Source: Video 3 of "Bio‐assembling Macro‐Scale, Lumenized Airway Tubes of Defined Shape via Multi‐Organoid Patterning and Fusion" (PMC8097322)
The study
The authors grow cystic airway organoids from adult mouse tracheal basal stem cells in Matrigel, free them at about day 12, pack them together into multi-organoid aggregates (MOAs), and culture these floating in medium largely without Matrigel to study how the organoids interact and whether they join.

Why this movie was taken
It is part of the live imaging of MOAs and shows one large MOA. It is a single panel of transmitted light (bright-field), with no fluorescent marker; dark areas are optically dense, and the paper calls the dense cellular material in the centre of organoids and MOAs "inner matter". The stepped black borders suggest stitched tiles. Black arrows and a text label were added by the authors. Nine frames, about eight distinct; the printed clock, read as h:min:s, runs from 00:00:00 to 24:00:00. Scale bar 500 µm. The MOA's age, its exact culture condition (presumably floating) and the frame interval are not stated for this movie.

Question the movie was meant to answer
How do the outline, the dense interior and the immediate surroundings of a large MOA change over time, if at all, and where?

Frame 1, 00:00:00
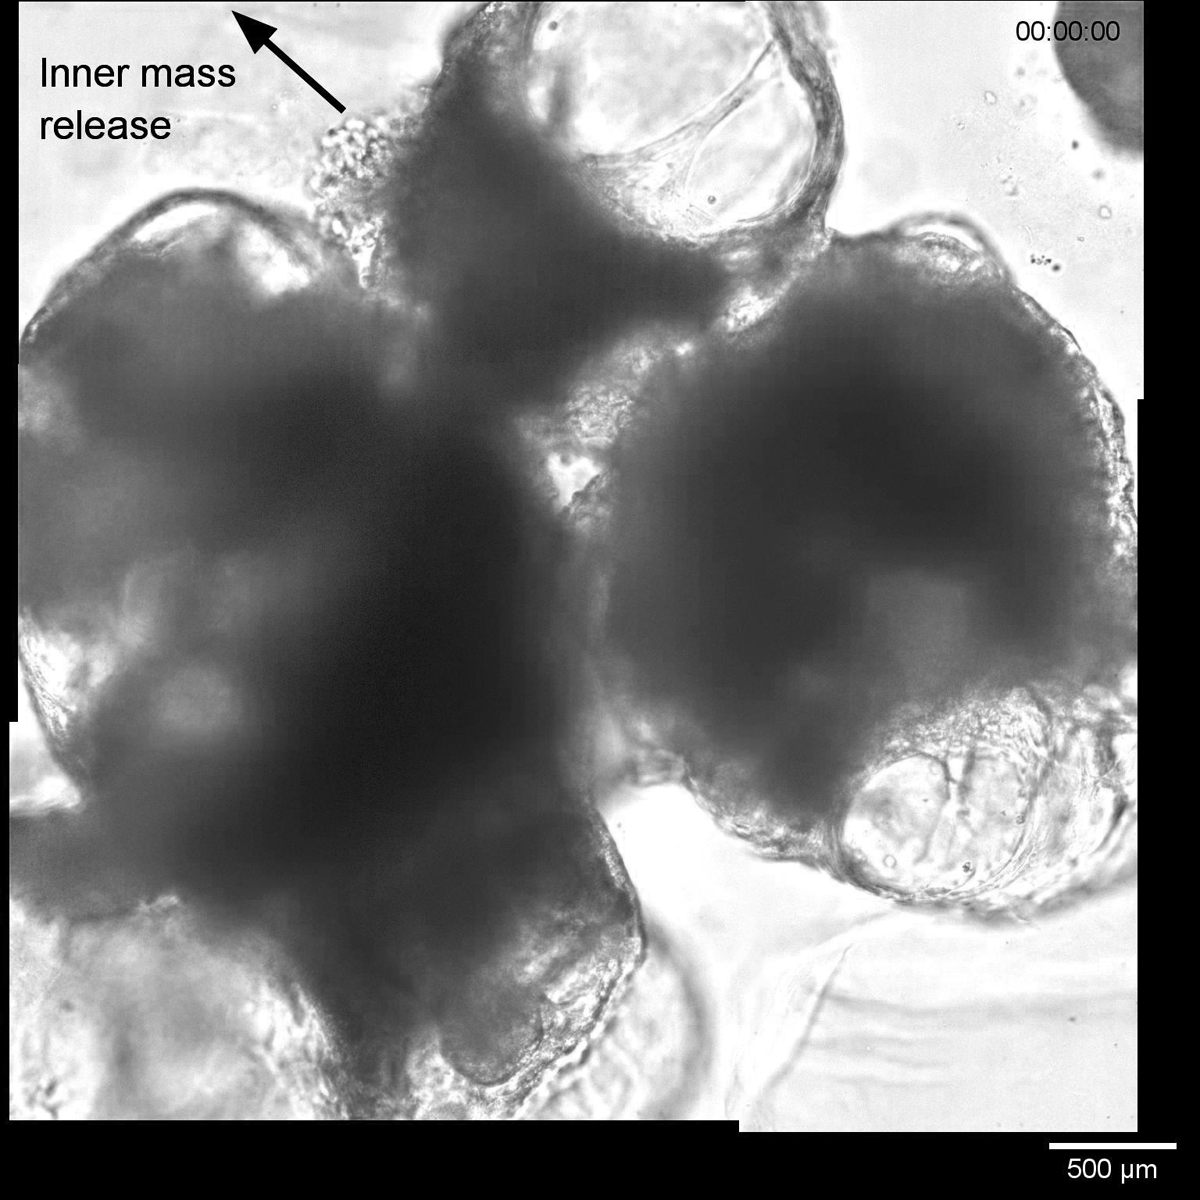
This multi-organoid aggregate is built from airway cysts, each grown from tracheal basal stem cells. In airway epithelium generally, basal cells divide and give rise to secretory and ciliated cells. In Matrigel-grown cysts the apical side usually faces the lumen, so mucus and shed or dying cells collect there, a likely source of the "inner matter". When packed cysts touch, their epithelia may adhere, remodel and eventually join their lumens. The movie asks whether this aggregate rounds up, fuses further, or empties its dense contents over a day.

At the start the aggregate, more than 4 mm across, is joined but still lobed: a deep cleft separates the two largest lobes, and granular tissue bridges its upper part. Most lobes are optically dense, from packed inner matter, sheer tissue thickness, or both; bright-field cannot separate these. Translucent cysts persist at the periphery, with thin walls and fine internal strands that may be folds or remnant partitions between neighbours. A granular, loosely clumped mass already sits outside the upper dense lobe, where the authors mark inner mass release. Its rounded grains suggest shed cells or debris, so release has probably begun before the clock starts, but one frame cannot show outflow or a breach in the wall.

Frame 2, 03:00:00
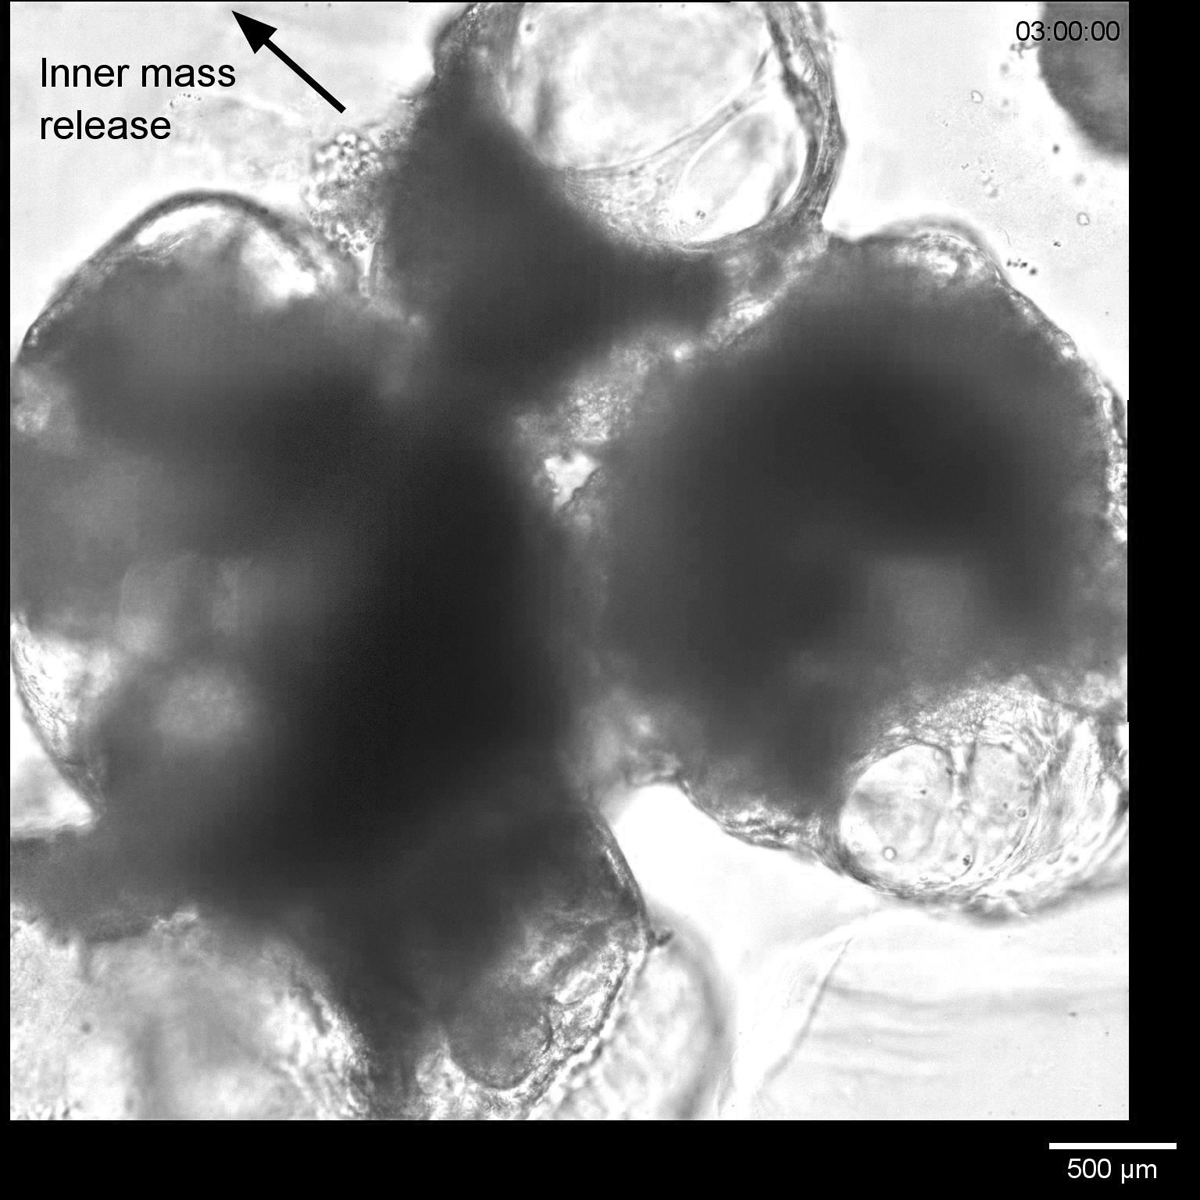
Over these three hours the aggregate neither rounds up nor empties. The dense lobes keep their outlines, and the deep cleft and the small gap in its granular bridge stay open; the two main lobes approach by at most about 30 µm, so any remodelling between them is slow.

The main change is at the surface. A small dark clump appears at the outer corner of the lower lobe, where the wall was smooth at the start. It may be shed cells or debris leaving the epithelium, though material drifting in from the medium could also have stuck there.

The thin-walled cysts change only slightly. The upper cyst's internal strands shift, but its floor stays at the same depth. The blurred cyst wall beyond the lower lobe sits about 40 µm farther along, and the lobe itself moves by the same amount, so this is turning tissue and gives no evidence of lumen swelling. On top of the right lobe, the clear crescent beneath the thin wall has narrowed, perhaps as fluid left it or tissue moved into it, though the wall is also less sharp.

The granular mass beside the upper lobe remains loosely clumped and has not grown, so active release there is still unproven.

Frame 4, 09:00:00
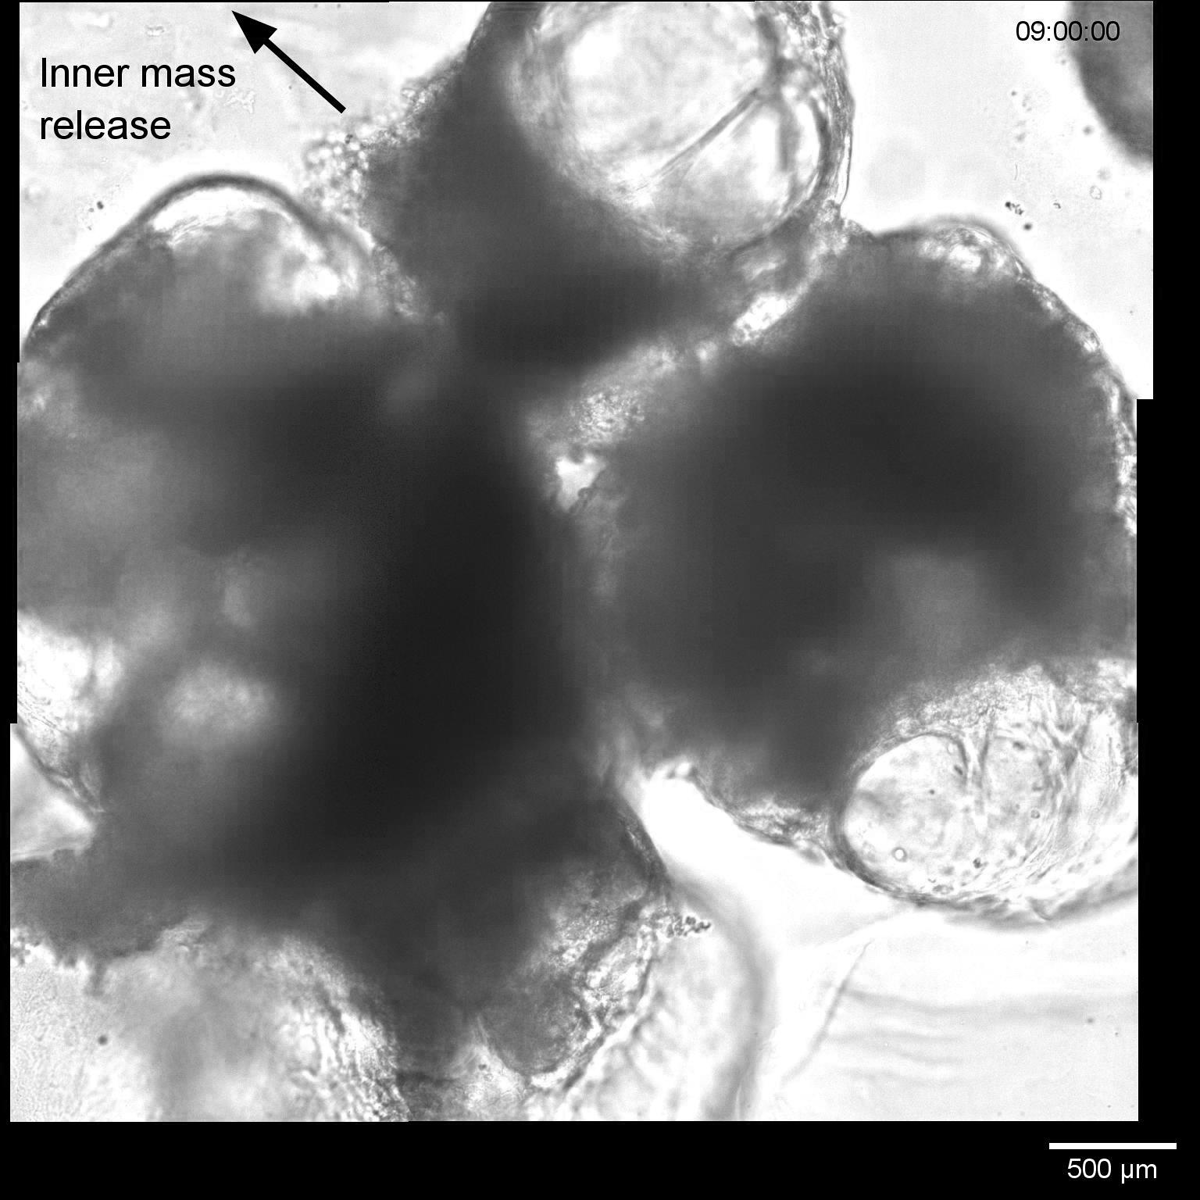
The two main lobes are swinging toward each other, so the aggregate is compacting even though its dense cores hold their form. The lower lobe's corner comes about 110 µm closer to the right lobe, narrowing the cleft from roughly 570 to 460 µm while its mouth stays open. Adhesion or contraction at the bridge could draw the lobes together, and a turning, loosely held aggregate could contribute.

The blurred cyst wall beyond the lower lobe travels almost entirely with that lobe, so it is not a sign of swelling. The dome on the left lobe does stand higher over a deeper clear space, and a translucent patch in that lobe widens and brightens, so fluid may be collecting there, probably by ion secretion drawing in water; tissue tilting out of the light path could look similar. The upper cyst's strand runs straighter and its floor is less sharp, and a narrow pocket between the upper and right lobes has cleared, so that junction is not visibly sealing.

Grains now form a short chain at the lower lobe's corner, where the earlier clump sat, and others fringe the dense tongue at the lower left; continued shedding is likely, but no breach is visible. Beside the upper lobe, a dense bulge has begun to show beneath the clinging grains, a possible start of outward movement.

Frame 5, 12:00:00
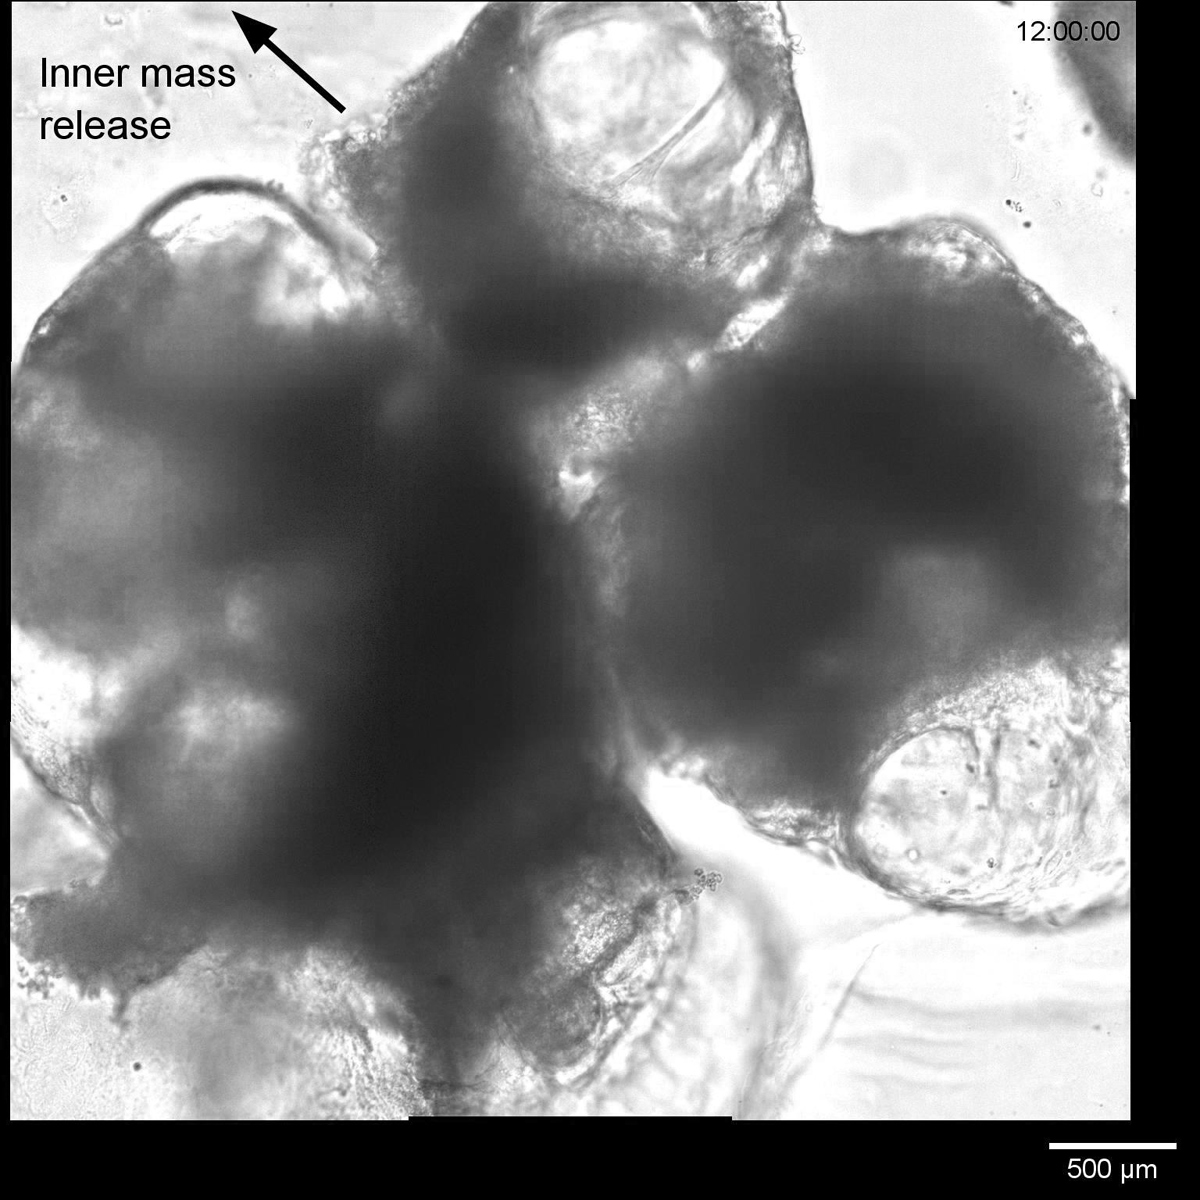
The upper cyst is now the part of the aggregate that changes most, and it appears to be partly collapsing. Its free wall lies roughly 200 µm farther in relative to the right lobe, its foot on that lobe is drawn in too, and its clear lumen is smaller, bordered by more folded, granular tissue. Fluid loss through a leak, or absorption by the epithelium, could slacken the wall this way; so could the wall contracting or the cyst rolling to show another face. No rupture or jet of contents is visible.

On the opposite side of the same lobe, dense tissue pushes roughly 100 µm farther out beneath the loose grains, and a granular fringe thickens along its shoulder. Outward movement at the marked release site therefore accompanies the cyst's shrinkage, although rolling could shift both edges.

The main lobes draw about 50 µm closer, and the small gap in their bridge is smaller, filled by tissue or debris; the cleft and the pocket beside the right lobe stay open. More rounded grains fringe the dense tongue at the lower left, and those by the lower lobe have only regrouped. The pale patch in the left lobe brightens further, while the darkest cores keep their opacity, so any clearing is local.

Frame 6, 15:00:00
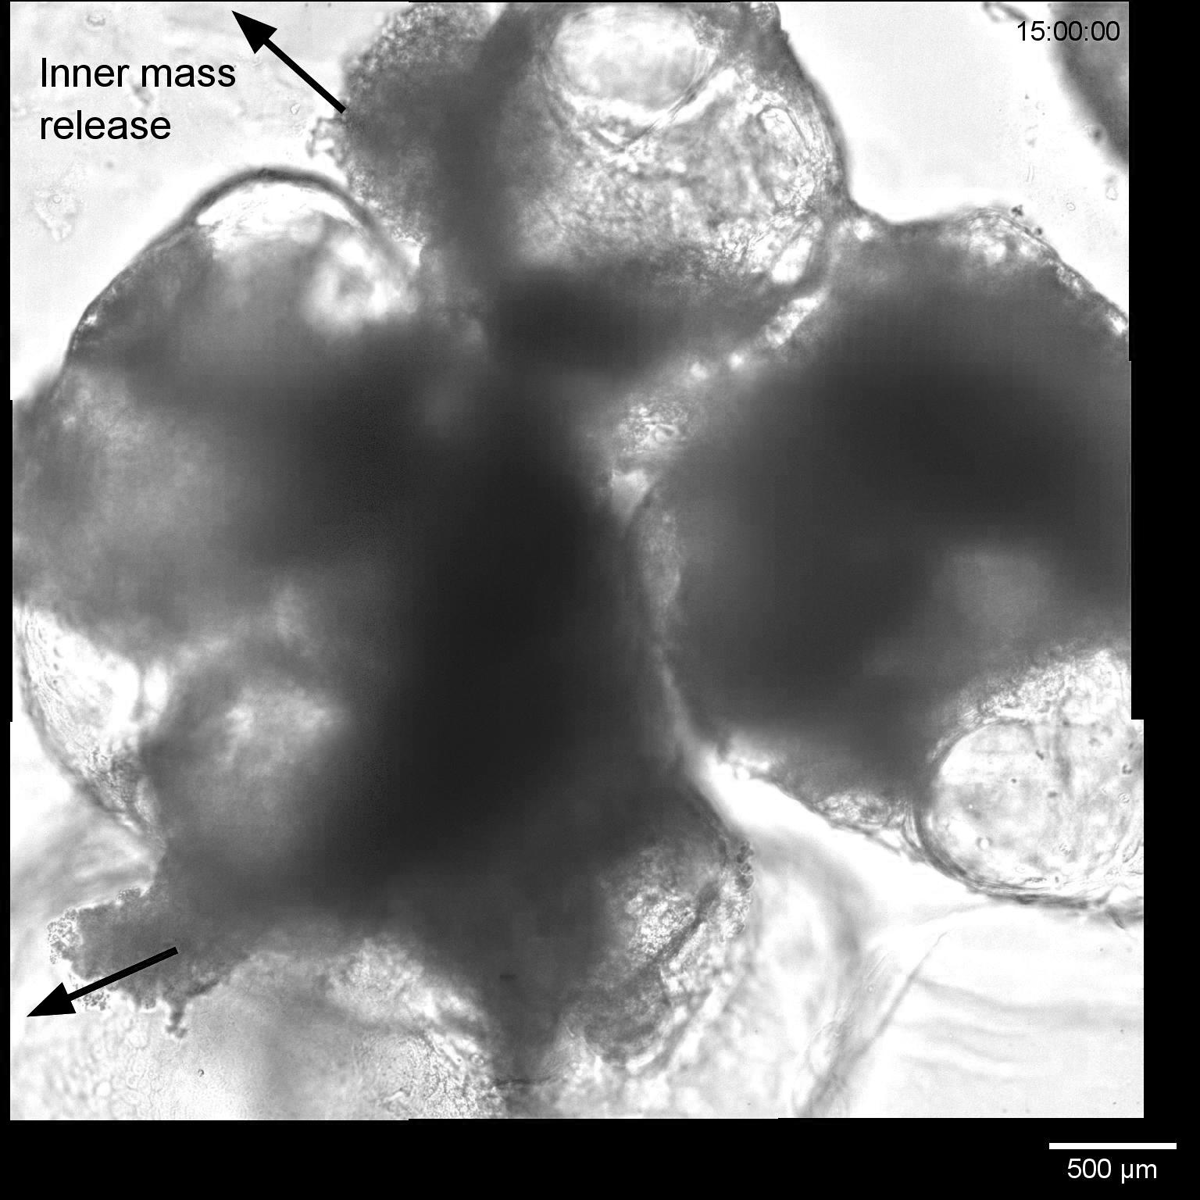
The aggregate is now pushing dense material outward. Beside the upper lobe, the granular mass has become a broad, rounded protrusion reaching about 500 µm farther out, even after allowing for the whole aggregate's sideways shift of roughly 200 µm. Over the same three hours the upper lobe's opaque area shrinks by about a third and its dense column narrows, as expected if inner matter moved from the lobe into the protrusion. This strengthens the case for release, although no wall opening is resolved and some rolling is possible.

The adjoining upper cyst loses more clear lumen while granular tissue spreads across its lower part. Pressure or contraction in this lobe may be squeezing inner matter out as the cyst slackens, but that coupling is a guess.

The authors now mark a second site at the lower left, where loose grains fringe a dense tongue. The tongue has been present since the start, but the field edge cut it off, so its lengthening is unproven; only the increase in its grains is clear. In the left lobe above it, the pale area has spread, which could mean that this lobe is losing dense contents too, or that it is filling with fluid or turning.

The two largest lobes continue to close on each other and the cleft is narrower, but it stays open, so fusion is incomplete.

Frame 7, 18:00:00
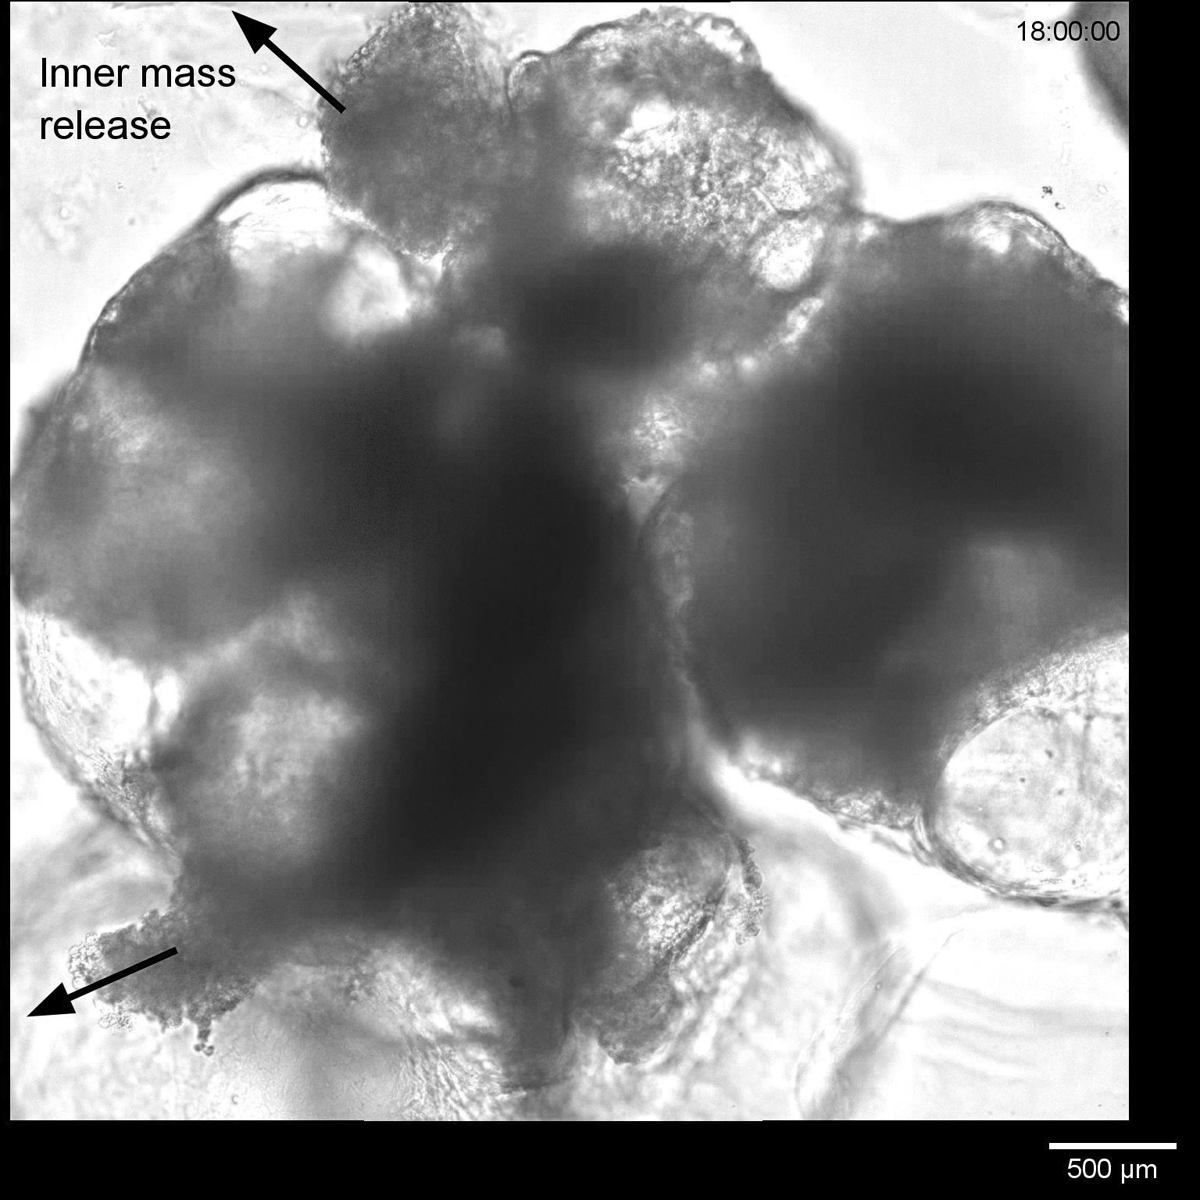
The upper lobe has emptied much of its dense column, and its cyst has lost nearly all of its clear lumen. The opaque band that stood between cyst and protrusion is now pale grey, leaving a dense remnant at the lobe's base, while the material outside stands out as its own dome. Granular tissue fills the cyst space that was translucent at 15 hours, and the cyst's top, previously beyond the field, has come into view with a bumpy edge, so the cyst probably shrank as fluid escaped and its wall slackened. Rolling could add to this.

The released mass has a grainy rim, a notch now separates it from the cyst, and it overlaps the left lobe's dome. It spread roughly 100–150 µm farther outward relative to that lobe, which drifted the other way. Loss of opacity inside, growth outside and collapse alongside together fit contents being squeezed out, but no opening is resolved.

At the lower left, the tongue moved with the aggregate and gained at most a few grains. A beaded strip of rounded grains stands out more along the lower lobe, consistent with shedding.

The two main lobes draw slightly closer, yet the cleft remains open. The right lobe's thin-walled cyst grows taller and rounder, and the clear space under the left dome deepens, so collapse is local.

